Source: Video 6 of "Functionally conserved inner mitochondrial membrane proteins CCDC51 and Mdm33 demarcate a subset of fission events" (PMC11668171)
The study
The authors ask whether proteins inside mitochondria take part in shaping and dividing them. They deplete or overexpress CCDC51 in cultured human cells, study Mdm33 in budding yeast, and film tagged versions of both proteins in living cells.

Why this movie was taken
It is one of a set following where CCDC51 sits along mitochondria over time. A wild-type U2OS cell (human osteosarcoma line) was transiently transfected with GFP-CCDC51 (green, an internally GFP-tagged CCDC51) and mito-mCherry (magenta, mitochondrial matrix marker). Cells chosen for this analysis had low GFP-CCDC51 levels and tubular mitochondria. There is one merged panel showing a small cropped region; overlap of green and magenta looks whitish. Live spinning-disk confocal imaging at 37°C, a single plane, so structures can drift out of focus. Frames are about 1 s apart; the printed clock runs from 0 to 119 sec. Scale bar 3 µm.

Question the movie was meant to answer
How is GFP-CCDC51 distributed along mitochondria over time, and does its distribution bear any relation to changes in the mitochondria?

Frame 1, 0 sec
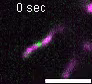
A mitochondrion in this osteosarcoma cell is a matrix-filled tubule wrapped by two membranes, and dividing it means narrowing and cutting both. From other work, the outer membrane is severed by the dynamin-related GTPase DRP1, often where ER tubules have already begun to squeeze, while fusion by mitofusins and OPA1 rejoins the pieces. How the inner membrane contributes is much less clear. CCDC51 sits in that inner membrane, so the experiment follows where it gathers and whether the tubule changes there; mito-mCherry reports matrix continuity, and neither DRP1 nor ER is labelled.

At the start, GFP-CCDC51 is concentrated in one focus partway along a tubule roughly 3 µm long, so much of the detectable protein is probably clustered in a local inner-membrane domain. A weaker signal, about a third to a half of the peak, follows the matrix along both arms; it may be a spread-out pool, although spill-over from the matrix channel could contribute. The matrix is thin and dim at the focus and fuller on both sides, as expected if the tubule is already narrowed there. The narrowing could be an early division site, a stable constriction, or two mitochondria meeting end to end; one frame cannot separate these. The tubule's fainter far end probably tilts out of the focal plane. Neighbouring mitochondria show matrix but no comparable focus.

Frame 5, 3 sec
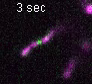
The GFP-CCDC51 cluster stays at the same thin point of the tubule for these three seconds, while the mitochondrion flexes around it. A freely diffusing membrane protein would be expected to spread noticeably along so short a tubule in that time, so CCDC51 is probably held there, by self-assembly or by the local membrane shape. The matrix remains faint at the focus and the two arms stay aligned, with no sign of separation. That fits a constricted but still connected tubule, though two attached mitochondria remain possible.

The arm on the lower side of the focus changes most: its free end becomes a fuller bulb, joined to the focus by a slimmer stretch of matrix. Matrix may be shifting toward the tip as the tubule is pulled or bent, perhaps by cytoskeletal motors, but a slight tilt through the focal plane could contribute. This slimmer stretch has no clear CCDC51 focus, so thinning alone does not appear sufficient to gather the protein.

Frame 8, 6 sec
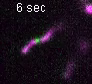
The CCDC51 cluster remains at the matrix-poor point while the whole tubule shifts slightly and bends there, so the cluster travels with the mitochondrion rather than sliding along it. The lower arm now arches toward the focus and meets the straighter upper arm at a shallow angle. A narrow neck would probably be more flexible than the fuller arms and act as a hinge when motors or neighbouring organelles push on the tubule, but two mitochondria attached end to end could bend the same way.

Matrix signal at the focus and just beyond it falls to about half that of the arms, but it does not disappear, the arms move together and no gap opens. Division is therefore not shown. A neck much thinner than the arms would look like this, but because optical blur also spreads light in from both arms, a closed inner membrane is not excluded.

The lower arm's slim stretch evened out within about a second or two, so its bulbous tip was a passing shape or focus change, and weak evidence about what recruits CCDC51.

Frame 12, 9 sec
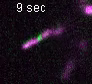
The mitochondrion keeps bending and the CCDC51 cluster stays at its matrix-poor point, now through about nine seconds of movement. The lower arm straightens as its free tip swings, while the upper arm bends partway along and its far part comes into better view, supporting the earlier guess that this end was tilted out of focus. Motors or contacts with other organelles are probably pulling on the tubule at more than one place.

The new bend gathers no comparable CCDC51 focus, so curvature alone does not seem enough to recruit the protein this quickly; a narrow neck or a stable assembly explains its position better.

By 9 sec the cluster looks slightly elongated and bridges the two arms, where a dim gap had separated it from the upper one. The arms are therefore not pulling apart, although movement between the two channel exposures could stretch or offset the signal. Matrix remains too faint there to tell a tight constriction from two attached mitochondria.

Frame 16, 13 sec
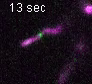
The mitochondrion appears to be thinning next to the CCDC51 cluster. From about 10 to 13 sec the matrix minimum at the junction deepens from about a half to about a third of the fullest arm signal. By 13 sec the lower arm's matrix is gathered toward its free end and tapers to a slim stretch at the focus, and the upper arm joins on the other side through a fainter one. Tension could draw out a weak neck and push matrix into the arms, or the constriction could be progressing. A slight tilt is also possible, as with the slim stretch seen earlier.

The upper arm has lost its mid-length bend and swung relative to the lower arm, making an offset at the focus, as a flexible neck would allow. The arms still move together, so division is not shown.

The CCDC51 cluster broadens briefly at 12 sec, then looks smaller and about a third dimmer. One frame at the end of the interval cannot show protein loss. Its position at the matrix-poor point has now held for 13 seconds.

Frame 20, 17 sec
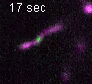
The mitochondrion unbends and holds together at the CCDC51 site. Between 13 and 17 sec its two free ends move apart by roughly 0.2 µm and the upper arm straightens and looks dimmer, but the tubule is hardly longer end to end than it was at the start. Unbending, and the far half rotating into the focal plane, could account for most of this; a lengthwise pull by motors or organelle contacts is possible but is not shown. The neck swings into a steeper link between the arms, giving an S shape.

By 17 sec the matrix at the link is stronger than at 13 sec, so the upper arm's faint matrix again reaches the cluster. That weakens the earlier suggestion of a progressing constriction: the connection probably persists, though blur from the arms means the signal cannot prove an open lumen.

GFP-CCDC51 looks dim and spread along the link at 15 sec, then compact and bright at 16 sec. A one-second change like this more likely reflects motion or focus than protein leaving and reassembling. The change of shape has neither dispersed the cluster nor moved it off the neck.

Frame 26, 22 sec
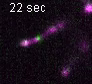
The mitochondrion straightens without lengthening much further, and its matrix connection weakens on one side of the CCDC51 cluster. The steep S-shaped link relaxes by about 19 sec, bringing the arms nearly into line while the free ends stay about as far apart, so whatever swung the arms has probably eased or balanced out.

Matrix still runs up to the cluster from both arms around 18 sec. By 22 sec the lower arm reaches it, but the upper arm fades just short of it. The neck may be tightening or closing there, yet this side has dimmed and recovered before and the arms remain aligned, so division is still not shown.

GFP-CCDC51 alternates between diffuse and compact from one second to the next and ends compact at the same junction, which again favours motion or focus over reassembly. The whitish signal at the lower tip comes and goes, so it is weak evidence for a second CCDC51 pool.

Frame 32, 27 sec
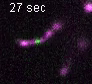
The mitochondrion folds at the CCDC51 site again, and its weakened matrix connection recovers. It stays almost straight until about 24 sec. By 26 sec the junction has moved sideways and become the vertex of a shallow V, with the upper arm swung steeper and the lower arm lying flatter. Bending centred on the cluster, as at 6 sec, supports a flexible neck there, probably flexed by motors or organelle contacts as tension along the tubule slackens.

Matrix in the upper arm stops short of the cluster at 23 sec but reaches its edge by 25 to 26 sec and stays there. The fading at 22 sec was therefore probably not lasting closure, though refocusing could contribute, and two abutting mitochondria could also close a gap this way.

GFP-CCDC51 remains at the vertex, now between matrix on both sides. The upper arm looks beaded only in the last frame, with no CCDC51 focus at the dip, so a new constriction is not established.

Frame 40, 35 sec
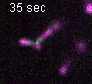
The mitochondrion folds sharply at the CCDC51 site and pushes out a short pocket of matrix there. It stays a gentle curve until about 31 sec. From 32 sec it kinks, and by 34 sec the inner end of the lower arm has swung down, turning the junction into a sharp V. This deeper folding fits a weak, flexible neck and suggests a local pull or compression, perhaps from a motor or organelle contact.

The new pocket lies just beyond the CCDC51 cluster at 34 and 35 sec. It is probably matrix of the lower arm displaced around the kink, though a side branch or another mitochondrion entering the focal plane could look the same. The lower arm's matrix becomes faint between pocket and tip, but no clean gap opens, so division is not shown.

GFP-CCDC51 stays at the vertex, between the upper arm and the pocket; its dimming at 35 sec is within earlier fluctuation. The upper arm's beading has largely evened out without division there, so it was not a lasting constriction.

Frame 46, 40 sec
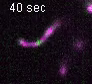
The mitochondrion relaxes its sharp fold without dividing, and the displaced matrix rejoins the lower arm. Most of this happens fast: by 36 to 37 sec the pocket beside the CCDC51 cluster has merged into the arm's inner end, and the V has opened into a smooth bend. The pocket was therefore probably lower-arm matrix bent around the kink, as guessed earlier, rather than a side branch or a passing mitochondrion. The faint stretch between pocket and tip also refills, and by 40 sec matrix runs fairly evenly along that arm, so the thinning there was temporary.

GFP-CCDC51 stays at the junction throughout, with matrix reaching it from both sides. Its brightening at 38 sec is brief, within earlier fluctuation. Surviving a sharp fold suggests a mechanically sturdy, flexible link, although two firmly tethered mitochondria could behave the same way.

The upper arm's matrix looks fuller midway along at 39 to 40 sec, tapering toward its far end. This could be matrix shifting or a change of tilt.

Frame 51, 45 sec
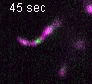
The mitochondrion rests in a gentle curve after its sharp fold, and the main change is in the upper arm's matrix. The fullness noted there at 40 sec evens out through 41 to 43 sec. It returns abruptly at 44 sec as a swelling midway along the arm, with a much dimmer segment beyond it, and both persist at 45 sec. Matrix may be collecting behind a newly narrowed stretch, but the far part of this arm has tilted out of focus before, and a bend out of the imaging plane would also dim the far segment and make the near part look fuller.

Faint whitish signal at the swelling's outer edge is too weak and brief to count as a second CCDC51 cluster.

The original cluster stays at the junction with matrix close on both sides, although the upper arm beside it looks slimmer at 44 sec. With little bending now, its persistence shows that the cluster does not depend on sharp folding. Division is still not shown.

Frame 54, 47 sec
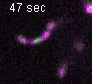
The mitochondrion's upper arm redistributes or refocuses its matrix while the CCDC51 junction holds. The swelling midway along that arm is gone within a second, leaving a fairly even tubule with its dim far segment partly filled in. The abrupt narrowing considered at 45 sec was therefore probably not a lasting constriction; a brief tilt or passing bulge fits better.

By 47 sec the upper arm looks shorter and curves more steeply, with matrix in two lumps separated by a slimmer, dimmer stretch. The far end may be bending out of the focal plane, or the tubule may be beading. The dip appears only in the last frame and has no clear CCDC51 focus, and similar beading at 27 sec evened out without division.

GFP-CCDC51 stays at the junction, compact until 46 sec, then dimmer and drawn out toward the lower arm, overlapping its matrix more. That is within earlier fluctuation, so spreading of the protein cannot be inferred. Matrix remains close on both sides and the arms stay joined.

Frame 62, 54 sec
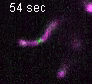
The mitochondrion evens out its uneven matrix and goes back to bending at the CCDC51 site, without dividing. The lumps in the upper arm persist through about 51 sec, so they were not a single-frame flicker, but by 54 sec they have merged into a fairly even tubule that reaches farther and fades at its end. Matrix has probably spread back along this arm as it straightened and came into focus; the dip was not a lasting constriction.

The lower arm also thins briefly between its tip and inner part around 50 to 52 sec, then largely refills. Neither dip gathers a clear CCDC51 focus, so passing thinning does not seem enough to recruit the protein.

Meanwhile the lower arm's tip gradually swings down, turning the smooth curve into a shallow angle at the junction. GFP-CCDC51 dims at 51 to 52 sec but is compact there again by 54 sec, so the drawn-out shape at 47 sec was transient. Matrix still flanks it on both sides, whether through one narrow neck or between two attached mitochondria.

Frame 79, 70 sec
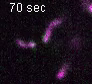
The mitochondrion appears to divide at the CCDC51 site, and the cluster weakens before the parting. At 55 sec the GFP-CCDC51 focus abruptly falls below half its usual strength and becomes a dimmer, broader bridge, which it remains until 67 sec. Both arms stay bright and in focus and the drop takes about a second, so neither defocus nor bleaching explains it well; part of the assembly has probably spread or come apart. At about the same time the tubule lengthens end to end by about 0.3 µm, perhaps under tension, although part of that could be the far end coming into focus.

Matrix at the junction nearly disappears at 56 sec, partly refills by 59 sec and breaks from 62 sec, leaving a gap of 0.2 to 0.3 µm. The gap narrows slightly around 66 to 67 sec with weak GFP still across it, so a thin membrane link may have outlasted the matrix break. At 68 sec that bridge is gone, and by 70 sec the ends are about 0.5 µm apart, with the lower arm drawn back and the upper arm's inner end steeper.

Losing a hinge that survived sharp folding suggests that the link was cut, probably by DRP1. Neither DRP1 nor the outer membrane is labelled, so release of two attached mitochondria remains possible. The cluster marked the future break, but this does not prove that it caused it.

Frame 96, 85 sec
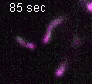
The two mitochondria stay separate after the break, which supports division at the CCDC51 site. Their facing ends drift almost into contact around 77 sec, with only a narrow, faint gap of about 0.2 to 0.3 µm, then part again to more than 0.5 µm by 85 sec without matrix visibly rejoining. They also move independently: the lower one straightens from a cup and tilts so that its outer tip rises and its new end drops, while the upper one shifts little. A remaining thin membrane tether cannot be excluded, but nearness alone did not lead to visible refusion. In other work, fusion needs mitofusin docking and then OPA1.

The compact GFP-CCDC51 focus does not return at either new end, although both ends stay in focus. Its loss is therefore more likely dispersal than defocus, perhaps because the narrow neck that held the assembly is gone, although the focus had already weakened while the arms were still joined. Bleaching is a poor explanation, since the loss came in abrupt steps. Weak GFP overlap appears at changing places along both daughters, such as midway along the lower one at 76 sec and on the upper one at 81 sec, consistent with spread-out protein but too brief to count as new clusters.

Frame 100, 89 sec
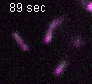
The two daughter mitochondria move farther apart, which makes a remaining membrane tether less likely. The lower one retreats as a whole: the gap between the facing ends roughly doubles by 89 sec, while the upper one barely shifts and neither new end is drawn out toward the other. Motors or organelle contacts probably move the lower daughter on its own, which the former shared junction would have resisted.

The lower daughter also loses its bend, mostly between 86 and 87 sec, and becomes a straight rod. Its matrix, fuller at the new end at 85 sec, is more even by 89 sec, either because it spread back along the tubule or because that end tilted slightly. The upper daughter's new end stays full and rounded, as expected of a sealed tip.

GFP-CCDC51 has not reassembled at either new end. A brief spot midway along the lower daughter at 88 sec is gone a second later, with no narrowing that lasts there, so it does not mark a new site.

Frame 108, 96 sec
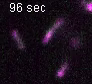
The two daughter mitochondria remain separate and change shape independently, further support for completed division. The upper daughter bends midway along its length, most sharply at 93 sec, where the tubule looks slimmer at the kink. By 95 to 96 sec it has straightened with matrix still running through, so this bend did not become a second cut. The lower daughter stays a fairly straight rod meanwhile, and the gap between the new ends holds roughly constant, so the retreat seen by 89 sec has paused.

From about 92 sec, matrix signal weakens toward the lower daughter's new end while faint GFP overlap remains. Matrix may have shifted toward the outer tip, leaving dispersed CCDC51 easier to see, but tilt or bleaching could contribute.

GFP-CCDC51 forms no lasting focus at the kink, again suggesting that curvature or brief thinning is insufficient. The bright overlap near the upper daughter's new end at 96 sec is too recent to call a cluster.

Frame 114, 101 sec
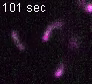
The two daughter mitochondria stay separate while the upper one curls into an arc. Its far half swings over from about 97 sec, eases briefly near 100 sec and is clearly arched by 101 sec, while its new end barely moves. Motors or organelle contacts are probably pulling mainly on the far half. Matrix is fuller at the new end and dimmer along the arch, perhaps because it shifted or because the far half tilts out of focus, but it runs through the bend without a gap, so there is no second division.

The lower daughter holds its place, and its matrix becomes more even, with signal returning toward the new end from about 99 sec. The weakening there at 96 sec was therefore redistribution or tilt; bleaching would not recover.

The GFP-CCDC51 overlap near the upper daughter's new end persists at 97 sec, then becomes diffuse, and no compact focus remains by 100 sec. It was not a lasting reassembly, and the new arch gathers no focus either.

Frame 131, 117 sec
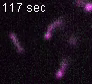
The two daughter mitochondria remain separate about 47 seconds after their clear parting, with no visible refusion, so the break behaves as a lasting division rather than a brief loss of matrix signal. Their new ends drift slowly farther apart, from about 1.2 to 1.3 µm at 101 sec to about 1.6 µm, while each tubule flexes on its own. The upper daughter's arch eases around 104 to 109 sec and tightens again by 117 sec, with matrix continuous through it, probably as pulling on its far half varies.

The lower daughter gathers matrix toward its ends at 106 to 108 sec, with a thin stretch between, but is a more even rod by 109 sec.

GFP-CCDC51 overlap appears midway along the upper daughter at 104 sec and midway along the lower one at 112 sec; neither lasts, unlike the cluster that held before division. A faint spot at the upper daughter's new end at 117 sec is too recent to interpret. The neighbouring mitochondrion below appears longer, probably as its dim end tilts into focus, without a lasting CCDC51 focus.

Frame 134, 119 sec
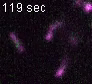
The two daughter mitochondria are still apart at the end of the movie, about 49 seconds after their clear parting. Each flexes only slightly, and the upper one keeps its arch with matrix continuous through it.

The faint GFP-CCDC51 spot at the upper daughter's new end at 117 sec is gone in the next image, so it was not reassembly. At 119 sec, GFP-CCDC51 appears on the lower daughter between its middle and its new end, where the matrix looks dimmer. It is only about a third as strong as the original cluster and appears only in the last frame. Similar spots at 88 and 112 sec did not last, so it cannot be called a new assembly.

Across the movie, CCDC51 held one cluster at a matrix-poor junction for about a minute; the cluster weakened at 55 sec, the mitochondrion parted there from 62 to 70 sec, and the focus was gone by 68 sec. That links CCDC51 to a probable division site, but a single event without labelled DRP1 or outer membrane cannot show whether it drives constriction or gathers at an existing neck.

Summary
A mitochondrion divides when its two membranes narrow and are cut. In other work, DRP1 severs the outer membrane, often where ER has already squeezed the tubule, while it is uncertain whether the inner membrane has machinery of its own (PMC4680886). Here the inner-membrane protein CCDC51 held one bright cluster at a matrix-poor junction from 0 to about 54 sec, moving with the tubule rather than along it. The junction behaved as a flexible hinge: it was folded sharply at 34 to 35 sec and relaxed by 37 sec without breaking, probably as motors or organelle contacts pushed and pulled. Matrix beside it faded and recovered several times. At 55 sec the cluster fell abruptly to less than half its strength, while the tubule lengthened by about 0.3 µm. Matrix at the junction nearly vanished at 56 sec, partly refilled, and broke from 62 sec. The last GFP bridge was lost at 68 sec, and by 70 sec the ends were about 0.5 µm apart. The two daughters moved independently, ended about 1.6 µm apart and did not visibly rejoin through 119 sec, as expected of completed division.

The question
The movie answers this partly. GFP-CCDC51 was distributed unevenly, with one dominant focus at a thin, matrix-poor point (0, 17 and 45 sec) and much weaker signal along the arms, and the mitochondrion parted at that point (62 to 70 sec). The focus weakened at 55 sec, before the parting, and then disappeared, leaving weak, variable signal on the daughters. Bends and brief thinning elsewhere gathered no lasting focus. The spatial link to the probable division site is therefore clear in this mitochondrion. Cause is not shown: the focus and thin point were present from the first frame, so their order is unknown. Without labelled outer membrane or DRP1, separation of two attached mitochondria remains possible. This is one event in an overexpressing cell, though another movie of the series (Video 7) shows a focus appearing about 40 sec before a tubule parts there.

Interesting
The CCDC51 site persisted for about a minute, through sharp folding, before parting. CCDC51 may mark a pre-constricted neck that waits for a cutting step. In other work, the matrix compartment constricts reversibly at conserved sites before some divisions, independently of DRP1 (PMC5472732). I am confident of the persistence, less of the meaning. In Video 9 of the series, DRP1 gathers beside a CCDC51 focus several seconds before the parting. Filming DRP1, ER and endogenously tagged CCDC51 together would show their order of arrival.

The focus lost more than half its strength several seconds before the matrix broke for good, with the arms still in focus. The assembly may come apart as part of scission rather than because the neck is gone. I am fairly sure of the timing here, but in Video 7 the focus stays bright on one new end for several seconds after the break, so the order is not fixed. Fast volumetric imaging with photoactivated CCDC51 could follow the protein, and blocking DRP1 would test whether the focus then persists.

The matrix broke at 62 sec while weak GFP still bridged the ends until 67 sec. The inner compartment may close before the outer membrane is cut. Confidence is low, given the single plane and faint signal. Outer-membrane labelling with photoactivated matrix protein could test this.

